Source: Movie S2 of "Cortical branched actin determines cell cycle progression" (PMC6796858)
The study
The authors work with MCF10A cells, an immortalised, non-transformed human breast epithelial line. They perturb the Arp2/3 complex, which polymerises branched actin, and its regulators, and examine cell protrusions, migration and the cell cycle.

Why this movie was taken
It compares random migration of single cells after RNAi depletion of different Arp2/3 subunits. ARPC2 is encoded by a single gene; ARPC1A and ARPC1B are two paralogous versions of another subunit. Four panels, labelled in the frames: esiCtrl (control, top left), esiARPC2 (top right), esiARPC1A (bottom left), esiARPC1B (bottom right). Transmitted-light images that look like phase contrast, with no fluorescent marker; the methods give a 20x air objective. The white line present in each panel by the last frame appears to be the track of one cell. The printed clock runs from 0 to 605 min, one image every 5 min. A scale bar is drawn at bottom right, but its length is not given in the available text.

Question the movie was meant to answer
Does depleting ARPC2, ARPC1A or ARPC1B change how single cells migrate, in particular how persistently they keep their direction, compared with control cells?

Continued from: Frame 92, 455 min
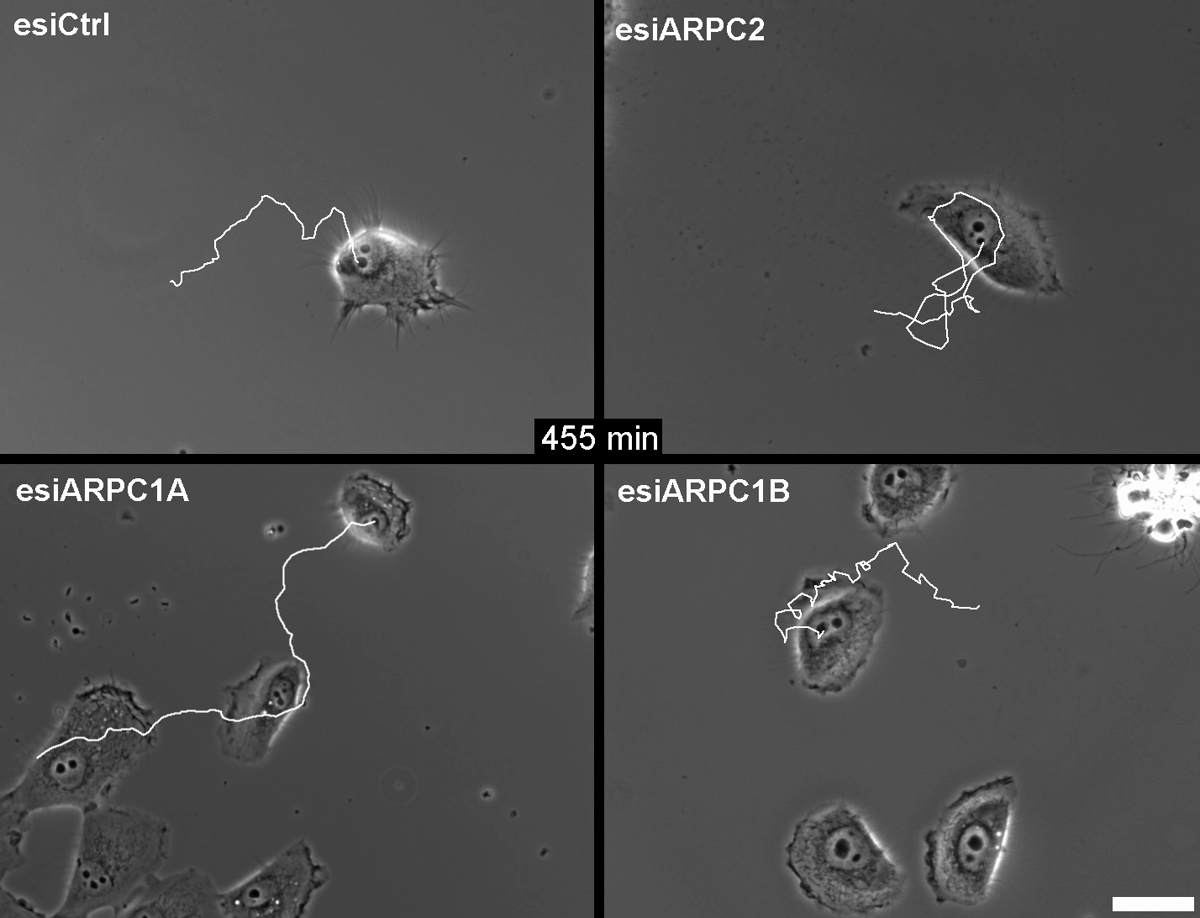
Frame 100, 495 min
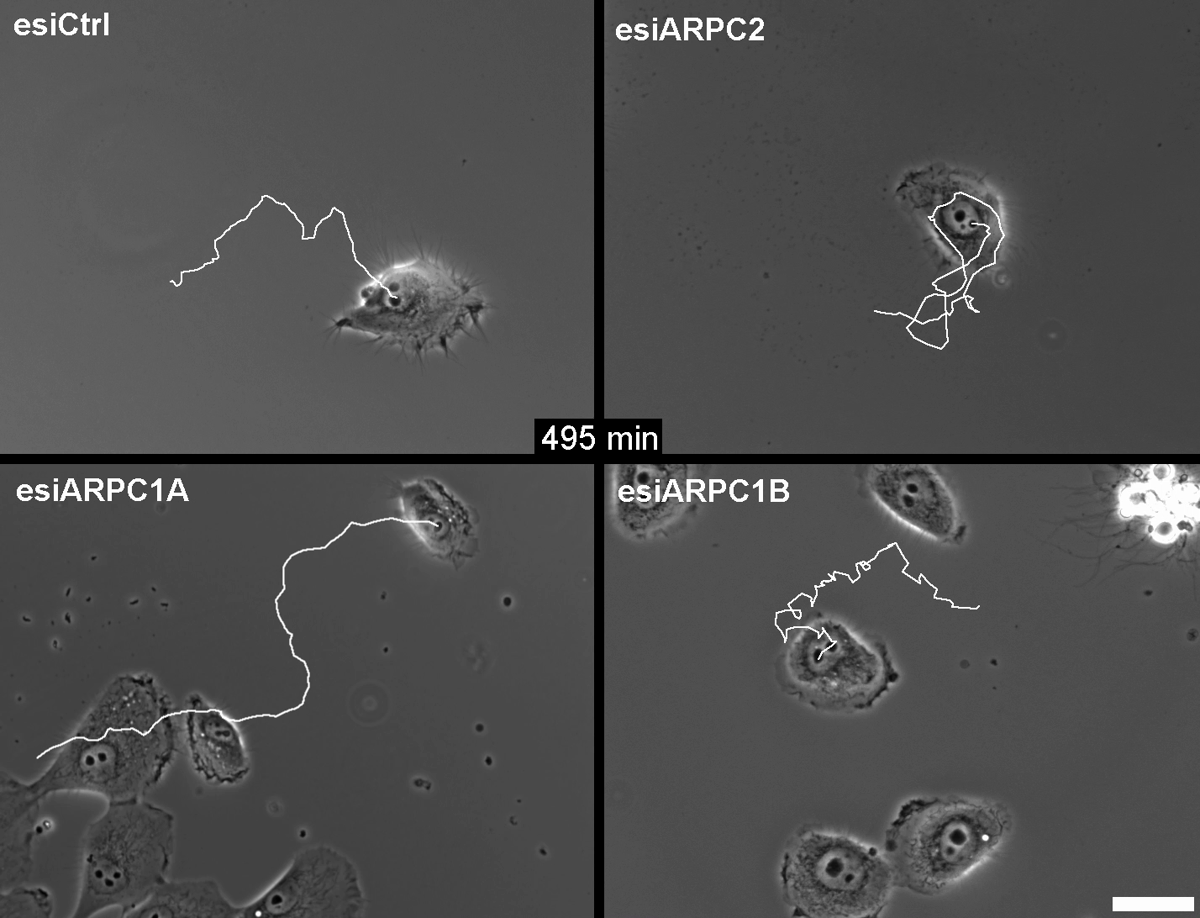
The ARPC2-depleted cell completes the tug-of-war its crescent shape suggested. Its two ends stay stretched until about 480 min. By 490 min the lower one has given way, leaving a smooth, rounded rear by 495 min, and the nucleus doubles back toward the surviving ruffled end. Loss of adhesion, probably under actomyosin tension, again reverses its course.

The ARPC1A-depleted cell does the opposite: a thin lamella widens along its front at 470 min, its taut rear stays opposite, and the nucleus advances steadily along its latest heading. Another ARPC1A-depleted cell narrows and moves up to the clustered cells.

The control cell keeps its spiky front and creeps forward, although one lower corner draws out into a taper.

The tracked ARPC1B-depleted cell forms a straight rear by 470 min, then compacts with little travel. Its lower neighbours lose their straight rears by 470–480 min and spread into contact by 490–495 min, so polarity again proves brief. The dying cell's processes multiply and lengthen.

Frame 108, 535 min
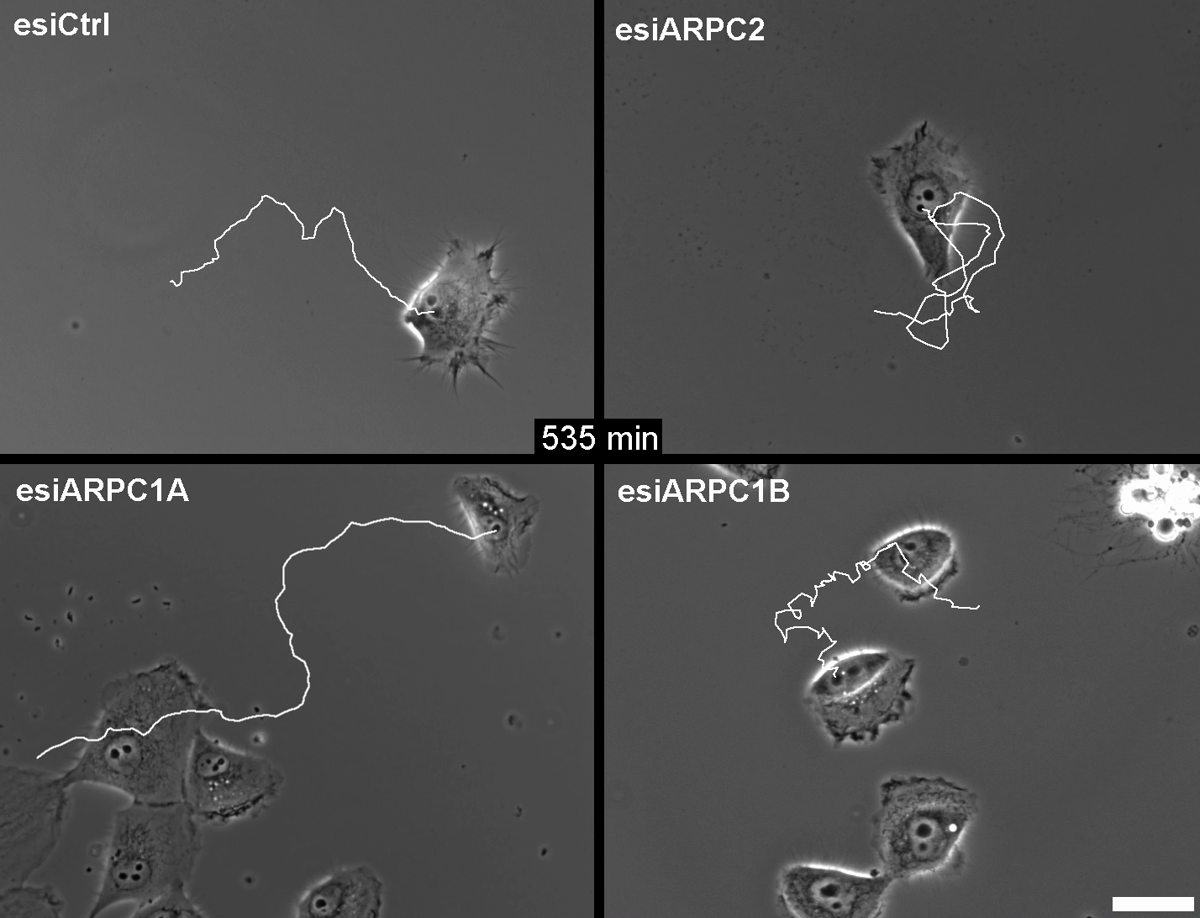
Rear formation steers most cells here, but only some hold the resulting axis. The ARPC2-depleted cell's rounded rear became a taut, probably contractile flank by 510–515 min. The cell narrowed beside it, then stretched along its length, and by 535 min it had a broad spiky front opposite a tapered tail, having turned by roughly a right angle. The control cell pulled its lower taper into a concave rear and held a similar course behind long spikes.

The tracked ARPC1A-depleted cell keeps advancing on its latest course. Another ARPC1A-depleted cell, at the cluster, ruffled on its free side, then spread against its neighbours, while a third left the cluster's edge.

The tracked ARPC1B-depleted cell made a straight rear at 510 min, weakened it by 520–530 min, then rebuilt it on the same side, a hint of polarity memory, though its nucleus gained little ground. A neighbour above it spread, formed a rear on its far side by 515 min and travelled toward the tracked cell. One of the lower pair gained a taut edge and drew its contact with its partner into a narrow bridge by 535 min. The dying cell's processes look more beaded, fitting late apoptosis.

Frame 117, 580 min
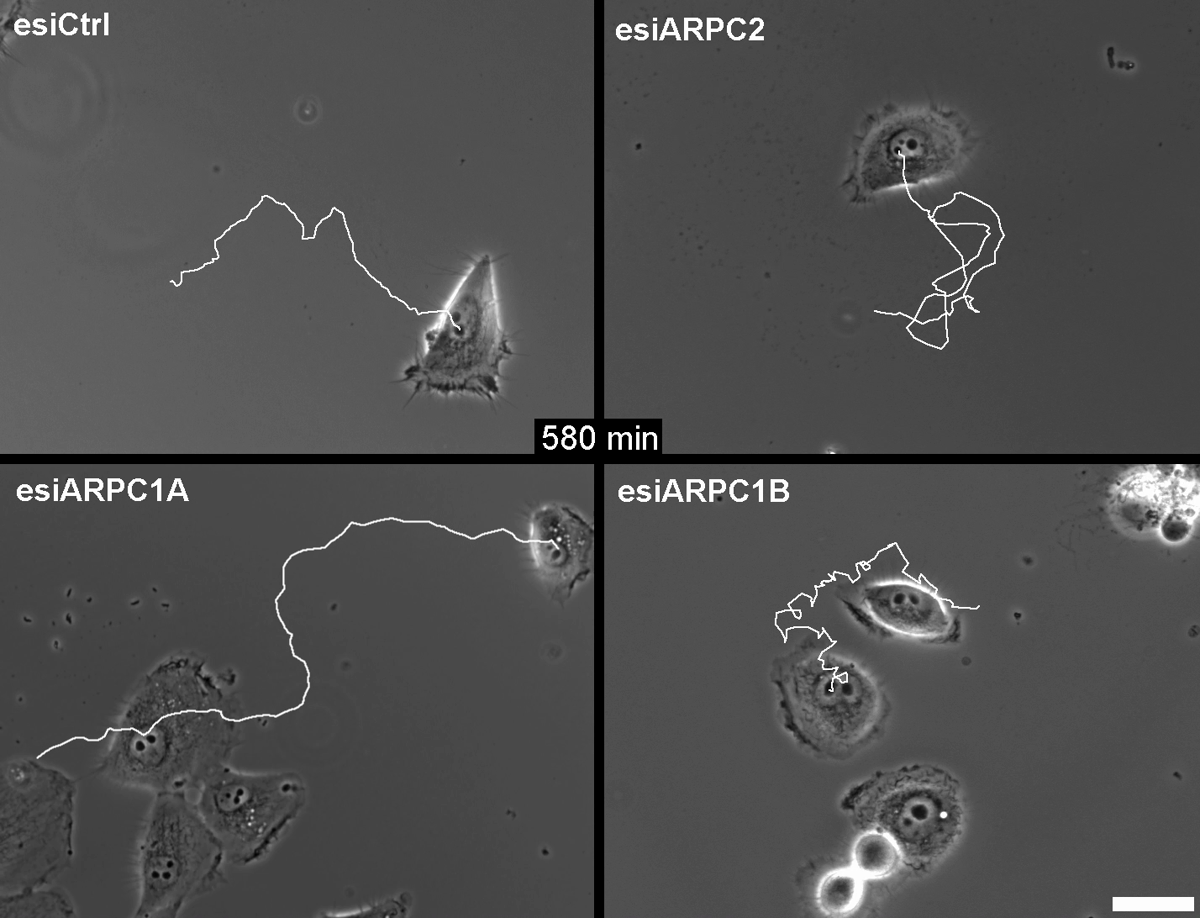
One ARPC1B-depleted cell now probably divides, so this depletion does not block division in every cell. The lower neighbour rounded up between 540 and 550 min, still tethered to its partner, became a smooth sphere by 560 min, split into two lobes by 575 min and by 580 min shows two similar round lobes with a deep cleft. Its cleft came about 25 min after rounding, against about 70 min in the earlier rounded cell, whose ball was also about 1.2 times wider, as a binucleate cell's should be. That earlier mitosis was therefore probably delayed. This cell shows no blebbing, which favours completed cytokinesis, though separated daughters are not yet visible.

The dying cell loses its bright refractility from about 560 min, swelling into pale blisters as its processes fade; its membrane has probably become leaky, as in secondary necrosis.

The ARPC2-depleted cell pulled in its tail by 560 min and its nucleus advanced behind a broad front, a rare straight stretch. The ARPC1A-depleted cell holds its course to the field's edge. The control cell draws one end of its fan into a taper by 580 min, its spiky front shifting away. The tracked ARPC1B-depleted cell lost its rear, ruffled on another side, then spread, weakening my suggestion of polarity memory.

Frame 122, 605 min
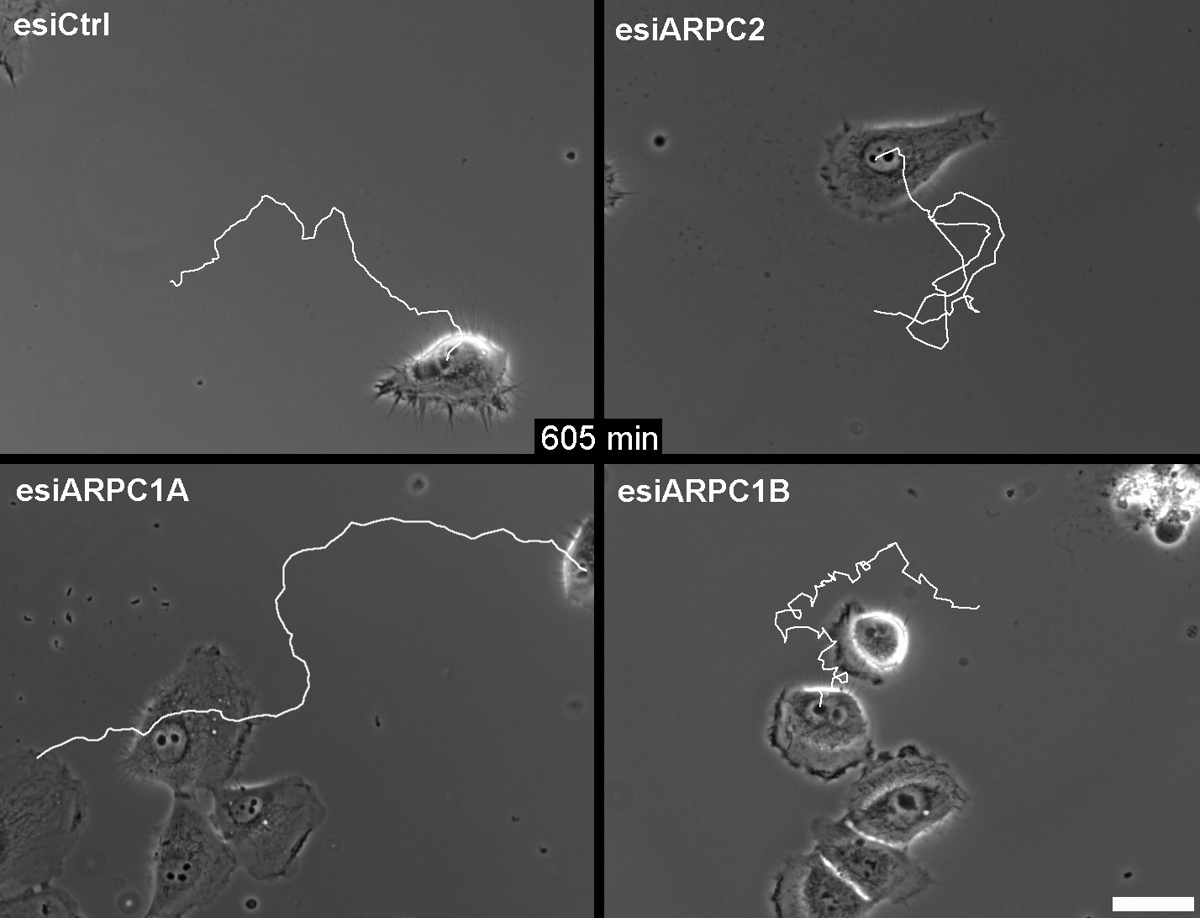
The ARPC1B-depleted cell has completed division: its two lobes flattened by 585 min, and by 605 min they are two spread daughters with a straight, bright border between them and another against their partner. The tracked ARPC1B-depleted cell's rear swung from one flank to an adjacent side, with ruffles opposite; its upper neighbour compacted but still ruffles, so mitosis is not evident.

The control cell released its taper by 590 min, leaving retraction fibres behind a rounded rear and turning behind its spiky front. The ARPC2-depleted cell drew out a tail from 590 min and turned again, ending its straight stretch. The ARPC1A-depleted cell moved steadily out of view.

Overall, net displacement divided by path length, sampled every 15 min, is about 0.76 for the ARPC1A-depleted track, 0.61 for the control, 0.37 after ARPC1B depletion and 0.19 after ARPC2 depletion. The ARPC2-depleted cell looped over a path as long as the ARPC1A-depleted cell's, while the ARPC1B-depleted path, though kinked, is about as long as the control's. The two paralogues may therefore affect persistence oppositely, perhaps because depleting ARPC1A favours ARPC1B-containing complexes; in other work the most active human complex contains ARPC1B and the least active ARPC1A (PMC7406314), though their ARPC5 subunits differ too. One track each cannot establish this.

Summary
A crawling MCF10A cell travels when a protruding front outcompetes its other edges and the rear lets go. In other work, Arp2/3-branched actin drives the lamellipodium and helps keep the front in place.

The ARPC1A-depleted cell kept one ruffled crescent for most of the movie. It held course until about 270 min, turned sharply by 310 min and again by 425 min, then ran to the field's edge. The control cell kept a spiky front but moved slowly, turning at 290–425 min and again near 600 min. The ARPC2-depleted cell repeatedly stretched between two ends until one released (by 150, 270, 310, 360, 415, 495 and 560 min), and at other times its smooth rear moved round it (180–220, 345 min); its path looped. The tracked ARPC1B-depleted cell alternated between all-round spreading and short-lived rears, making most of its net gain in the first 90 min.

Among other ARPC1B-depleted cells, one rounded by 175 min, formed a cleft at 245 min and died, while another divided at 540–605 min.

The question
Partly. The example tracks suggest that the subunits affect persistence differently. Net displacement over path length, sampled every 15 min, is about 0.76 for the ARPC1A-depleted cell, 0.61 for the control, 0.37 for ARPC1B depletion and 0.19 for ARPC2 depletion. By 250 min the ARPC2-depleted cell is already far less direct (0.35), while control and ARPC1A-depleted cells are both still nearly straight; the full order is plain at 455 min. The ARPC2-depleted cell covered about 1.7 times the control's path, as much as the ARPC1A-depleted cell, so it lost heading rather than motility. The ARPC1B-depleted cell's path is about as long as the control's but ends nearer its start.

With one chosen track per condition, cell-to-cell variation is unknown. A fast ARPC1B-depleted neighbour left view by 250 min, and in another movie of this study a GFP control cell made a wide U-turn. Nuclear wobble or tracking error adds kinks, most in the ARPC1B-depleted track; cell contacts may steer some cells, and knockdown is not visible.

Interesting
1. Rear position seems to set direction. The ARPC2-depleted cell changed course when an end released or its taut edge moved, with a front forming opposite. Weak fronts may leave steering to contractility. I am moderately sure of the sequence, but not of its cause. Imaging myosin II and adhesions, and locally inhibiting or activating RhoA, would test it.

2. Spikes did not mark Arp2/3 loss. The tracked control kept a spiky margin, while the ARPC2-depleted cell made a smoother fan at 425 min and both paralogue depletions kept ruffles. A control in the study's GFP movie had a ruffled crescent, so this spiky control may not be typical. Residual complexes or formins may contribute. The shapes are clear; their molecular basis is a guess. Live actin and Arp2/3 imaging, knockdown blots, rescue and formin inhibition could separate these.

3. A large, apparently binucleate ARPC1B-depleted cell rounded, stayed smooth for about 70 min, split into two lobes that drew together again, then blebbed and grew long, beaded processes. The cell that divided normally took only about 25 min from rounding to cleft. A slow, faulty mitosis followed by death is likely; whether cytokinesis finished, and any link to ARPC1B, are unknown. Histone and caspase reporters, tubulin labelling and counts across conditions would test this.

